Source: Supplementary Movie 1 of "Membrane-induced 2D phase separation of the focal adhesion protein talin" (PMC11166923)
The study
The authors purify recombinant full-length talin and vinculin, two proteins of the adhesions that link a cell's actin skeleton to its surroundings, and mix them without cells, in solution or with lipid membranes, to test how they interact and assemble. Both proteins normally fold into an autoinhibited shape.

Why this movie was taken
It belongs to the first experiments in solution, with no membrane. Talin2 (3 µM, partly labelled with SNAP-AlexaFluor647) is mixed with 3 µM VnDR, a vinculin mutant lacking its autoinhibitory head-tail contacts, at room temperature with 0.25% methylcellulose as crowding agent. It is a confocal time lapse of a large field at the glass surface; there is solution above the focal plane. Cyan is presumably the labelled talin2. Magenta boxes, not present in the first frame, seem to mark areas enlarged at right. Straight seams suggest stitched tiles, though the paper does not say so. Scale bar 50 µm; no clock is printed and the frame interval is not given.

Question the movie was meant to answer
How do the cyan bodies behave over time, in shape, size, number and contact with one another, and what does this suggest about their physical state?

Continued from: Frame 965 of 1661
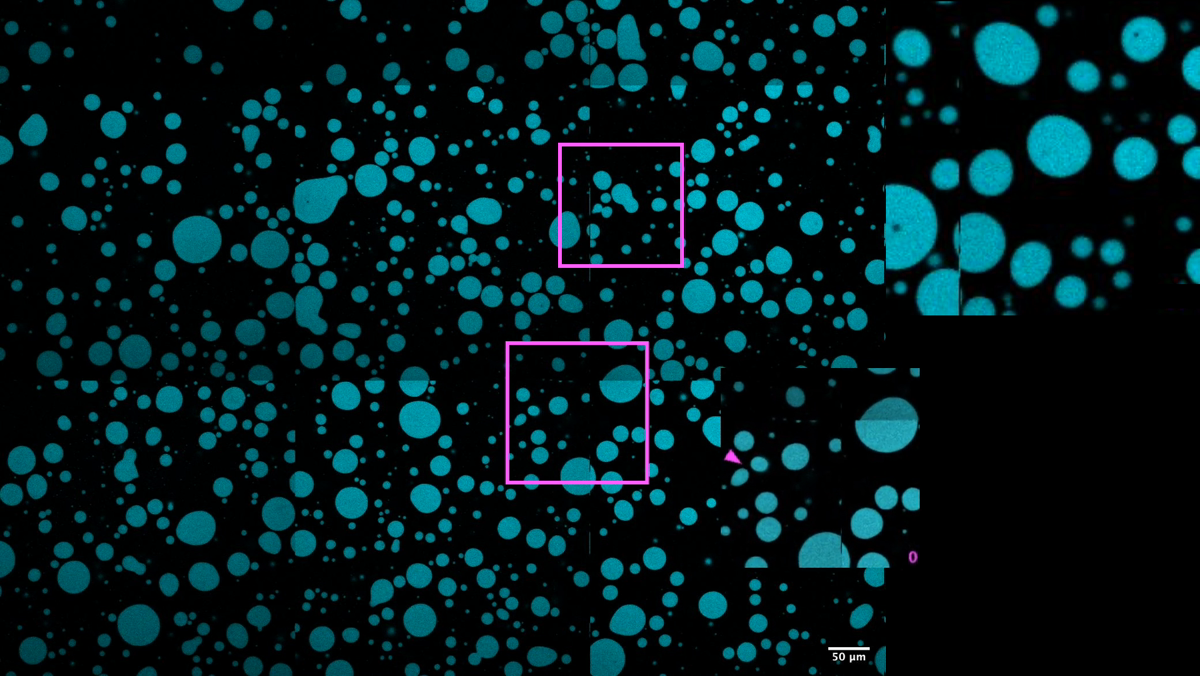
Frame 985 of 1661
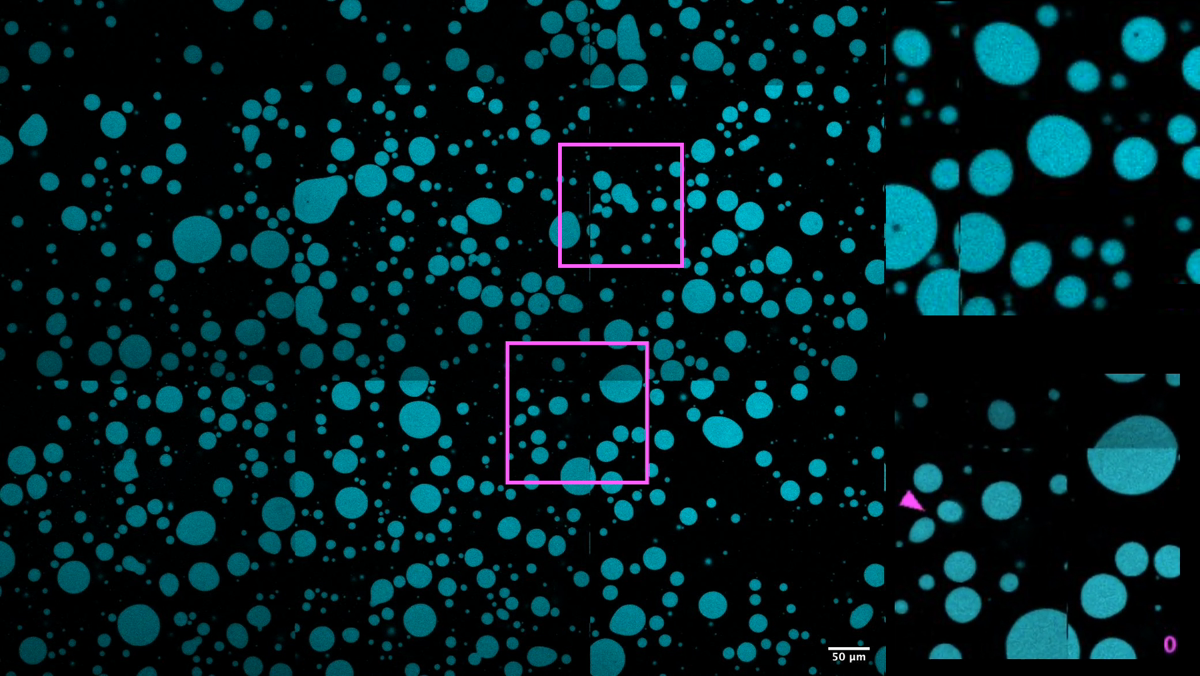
The talin2 droplets do not change here: the second region is still held at time 0 and only its inset is being enlarged, so neither growth nor hardening can be read from it.

At this size, the arrowed pair looks like two separate bodies without a broad talin-rich neck, unlike the large pair in the first region. Fusion has therefore probably not begun, or contact is only just opening. The lower partner is a smooth oval tapering toward its neighbour, and could be relaxing from an earlier merger. The upper partner has a soft halo on one side, perhaps from a droplet just out of focus that is settling beside it.

Other close neighbours in the same area, including a stacked pair just below, also keep distinct outlines. They offer a useful comparison once time runs: if the arrowed pair fuses while these stay apart, the barrier to contact, rather than slow rearrangement of talin-VnDR bonds, probably decides when fusion starts.

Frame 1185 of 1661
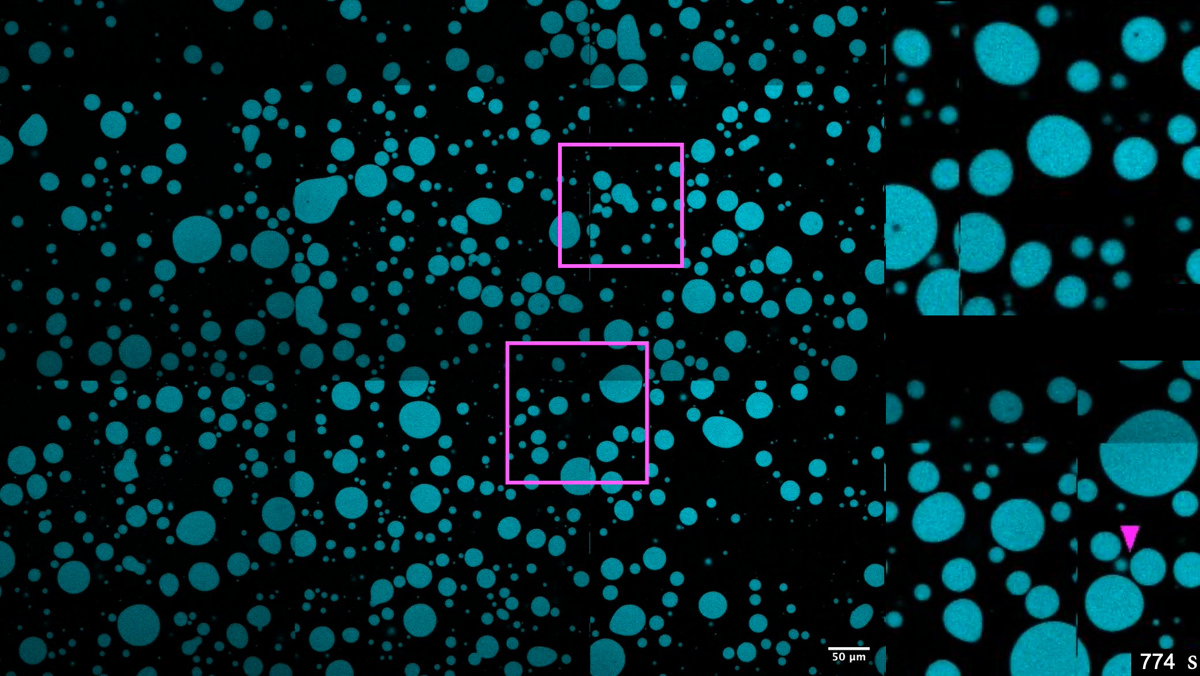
The talin2 droplets in the second region also fuse as viscous liquids, and droplets settling from above supply much of the material. The haloed upper partner of the arrowed pair is a far larger round droplet by 24 s, so the halo was probably a sinking droplet; it necks to the lower partner by 48 s, making one pear by 96 s. Beside it, a newcomer meets a droplet at a narrow neck at 96 s; the waist is gone by about 150 s and the body is nearly round by 497 s. The pear is slightly smaller, 28 against 30 µm, yet still slightly oval at 774 s, so size alone does not set the finish, and hold on the glass may differ between bodies. A tiny pair below joins by 120 s and is nearly round by about 425 s. An upper pair joins at about 450 s and is nearly round by 642 s. A large droplet to the right swells by about 30% in area between roughly 400 and 640 s with no partner in view, probably fusing with droplets that land on it.

The stacked pair stays separate, although its lower member takes in a tiny droplet at about 714 s. A droplet that came into focus beside a neighbour by 361 s also stays apart. Talin-VnDR bonds evidently permit flow once a neck opens, so a contact barrier, or a gap below resolution, probably limits when fusion begins.

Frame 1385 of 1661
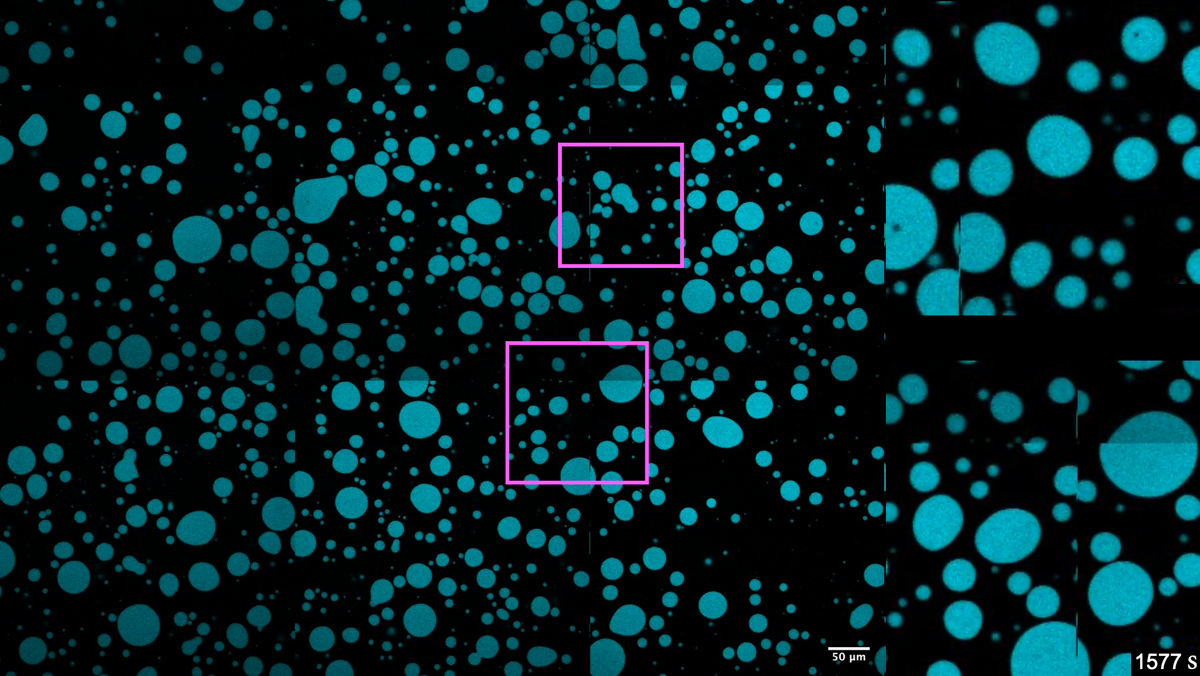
The talin2 droplets still flow at 26 minutes, and small newcomers help larger neighbours merge. At 774 s a tiny droplet sits in the gap between three others. By 847 s it has fused with one of them, which bulges across the gap, and by 875 s the bulge has joined the largest: the tiny droplet bridged them. The waisted body, about 36 µm across, is an egg by 1043 s and nearly round by about 1500 s. The third neighbour stays separate, so closeness alone still does not trigger fusion.

Another droplet, blurred at 847 s and sharp by 875 s as it sinks between two large ones, takes in a tiny neighbour at 947 s and joins only the right-hand large one by 995 s. The left-hand one then receives its own sinking droplet, blurred at 1031 s and joined by 1140 s, whose tail draws back into a blunt oval by 1577 s. Small droplets may join more easily because less liquid must drain from between them. Rounding over roughly ten minutes resembles the early fusions, so talin-VnDR bonds show no clear slowing of exchange.

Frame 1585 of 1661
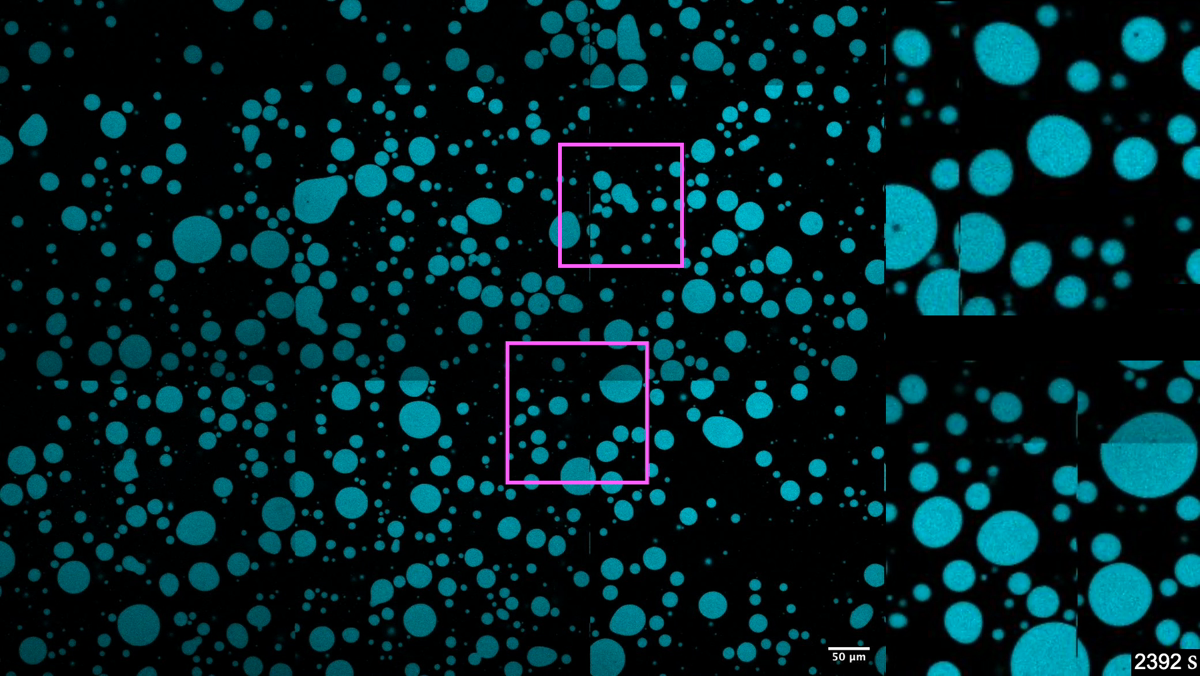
The talin2 droplets still fuse as viscous liquids at almost 40 minutes, and sinking droplets still start many of the mergers. A faint, blurred spot beside a small droplet at 1858 s is a sharp newcomer by 1967 s and joined through a neck at 1991 s. The waist is gone by about 2040 s, leaving an oval that is nearly round by 2392 s. A tiny pair nearby merges at about 1991 s; the lower droplet of the stacked pair takes in another small one by 2135 s and is nearly round again by 2392 s. These times resemble those of similarly small pairs early in the recording, so talin-VnDR bonds probably exchange about as readily as before.

The two large ovals, roughly 28 and 32 µm across, creep toward circles over the whole interval, and both are still slightly oval. The bridged body is larger, about 35 µm, yet already circular, so distance of flow alone does not explain the delay. Uneven hold on the glass is more likely than hardening of the material, which should slow all of them. The ovals also lie close together without joining, whereas the newcomer fuses soon after arriving; landing directly against a neighbour may help contact open.

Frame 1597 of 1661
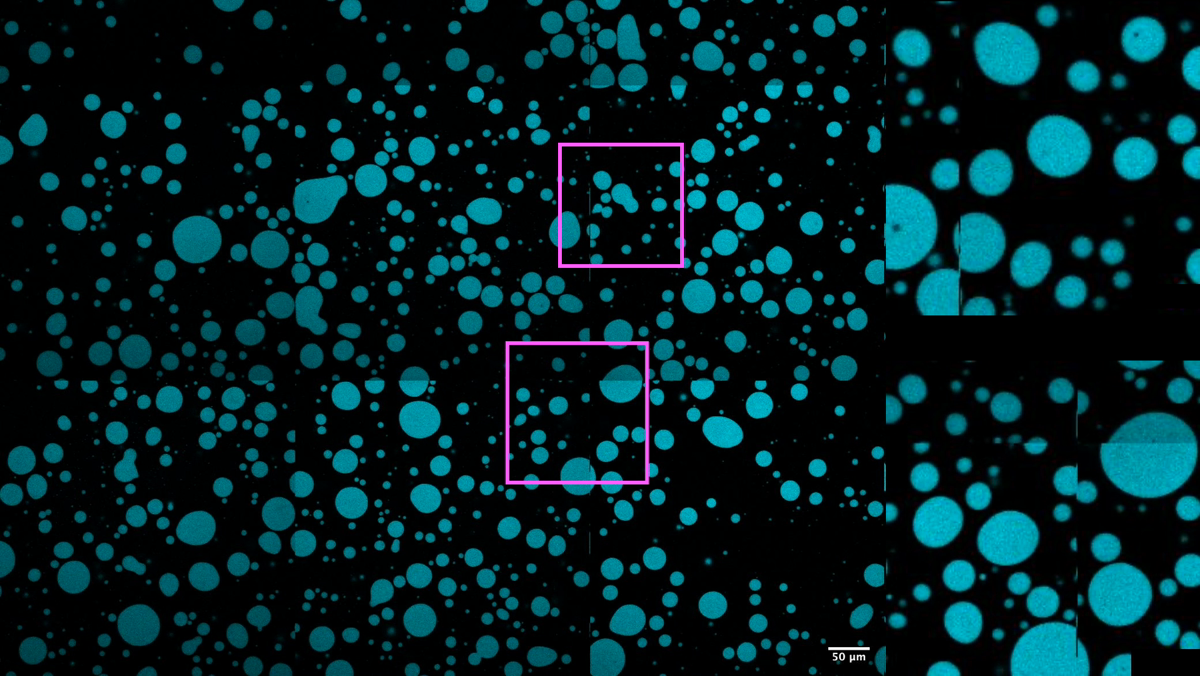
The talin2 droplets did not visibly change here: the clock advances only from 2392 to 2416 s before it disappears and the second region is held at its last image. No neck opens and no neighbour is absorbed, but 24 s is short compared with the minutes these bodies need to round, so this is not evidence of hardening.

The last recorded state still looks liquid. Most talin-rich bodies are nearly round, while the two large ovals remain slightly elongated because their slow relaxation was cut off by the end of the recording, or because drag on the glass is holding them. They also stay separate despite lying close together, consistent with contact limiting fusion. Fusion and rounding over 40 minutes support talin-VnDR bonds that keep rearranging, but with both partners carrying the same label, the movie cannot show how fast individual molecules mix or exchange.

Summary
Talin2 concentrates into dense droplets when mixed with open vinculin (VnDR) and a crowding agent, without membrane, actin or force. This fits cell work in which releasing autoinhibition is enough for tight talin-vinculin association without force (PMC7039207). Probably each VnDR-bound talin, loosened from its folded form, makes several weak contacts, building a network whose bonds break and re-form. Vinculin is not visible here, so that part is inferred.

Droplets already exist in the first image. Across the wide field they fuse and round, while those in focus rise from about 650 to over 1,200, many sinking from the solution above and some apparently fusing on top of droplets already there. In the first enlarged region, a large pair lost its waist by about 80 s but was still slightly oval at 794 s; new partners fused and rounded up to 2412 s. The second region behaved alike: the arrowed pair had merged by 96 s, a tiny droplet bridged two larger ones at 847 to 875 s into a body that was nearly round by about 1500 s, and a late newcomer's neck closed between 1991 and about 2040 s. Surface tension drives this flow and viscosity slows it. Long still stretches are held images, and one stretch is reversed playback.

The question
The talin2 bodies behave as viscous liquid droplets. They touch, open a neck, merge and relax toward circles; small pairs finish within minutes, while bodies around 30 µm take from about seven minutes to longer than the recording. Fusion makes larger bodies, yet arrivals from above outnumber mergers, so the number in focus rises. Many close neighbours stay separate.

The movie answers the question clearly for shape, fusion and fluidity over 40 minutes (frames 1 to 121, 277 to 877 and 985 to 1597). It answers only partly for internal state: a slowly flowing viscoelastic material could look similar, and molecular exchange is not measured. The companion bleaching movie, at 2 µM of each protein, shows a bleached spot refilling slowly and about two-thirds recovered by its end, near ten minutes, as a very viscous liquid would.

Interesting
First, some neighbours lie almost touching for many minutes without joining, one stacked pair for the whole recording, while others fuse soon after arriving. A draining film of solution, surface charge or hold on the glass could limit fusion. I am fairly sure of the pattern, not the cause. Varying salt, methylcellulose and glass coating, with z-stacks to check for real contact, would test it.

Second, excess length decays over roughly 3.5 to 9 seconds per micrometre of diameter, suggesting high viscosity relative to surface tension, but size is not the whole story: a 35 µm body became circular while 28 and 32 µm neighbours stayed 10 to 15% longer than wide. Uneven hold on the glass is my best guess. Viscoelasticity can also make fusion times misleading in other condensates (PMC8514506). Shape decay on passivated glass, plus two-colour fusion, would separate these.

Third, at least three large droplets contain a small dark spot that deepens with time; in two of them in the first region, its signal falls from over 0.8 or just under 0.8 to about 0.5 of the surroundings by 2412 s, in one without any visible fusion after about 600 s. A talin-poor phase, solution bubble or particle could do this; trapping during a fusion alone would not explain the deepening. I am confident of the spots, not their nature. Z-stacks, labelled VnDR and a tracer dye in the solution would distinguish these.

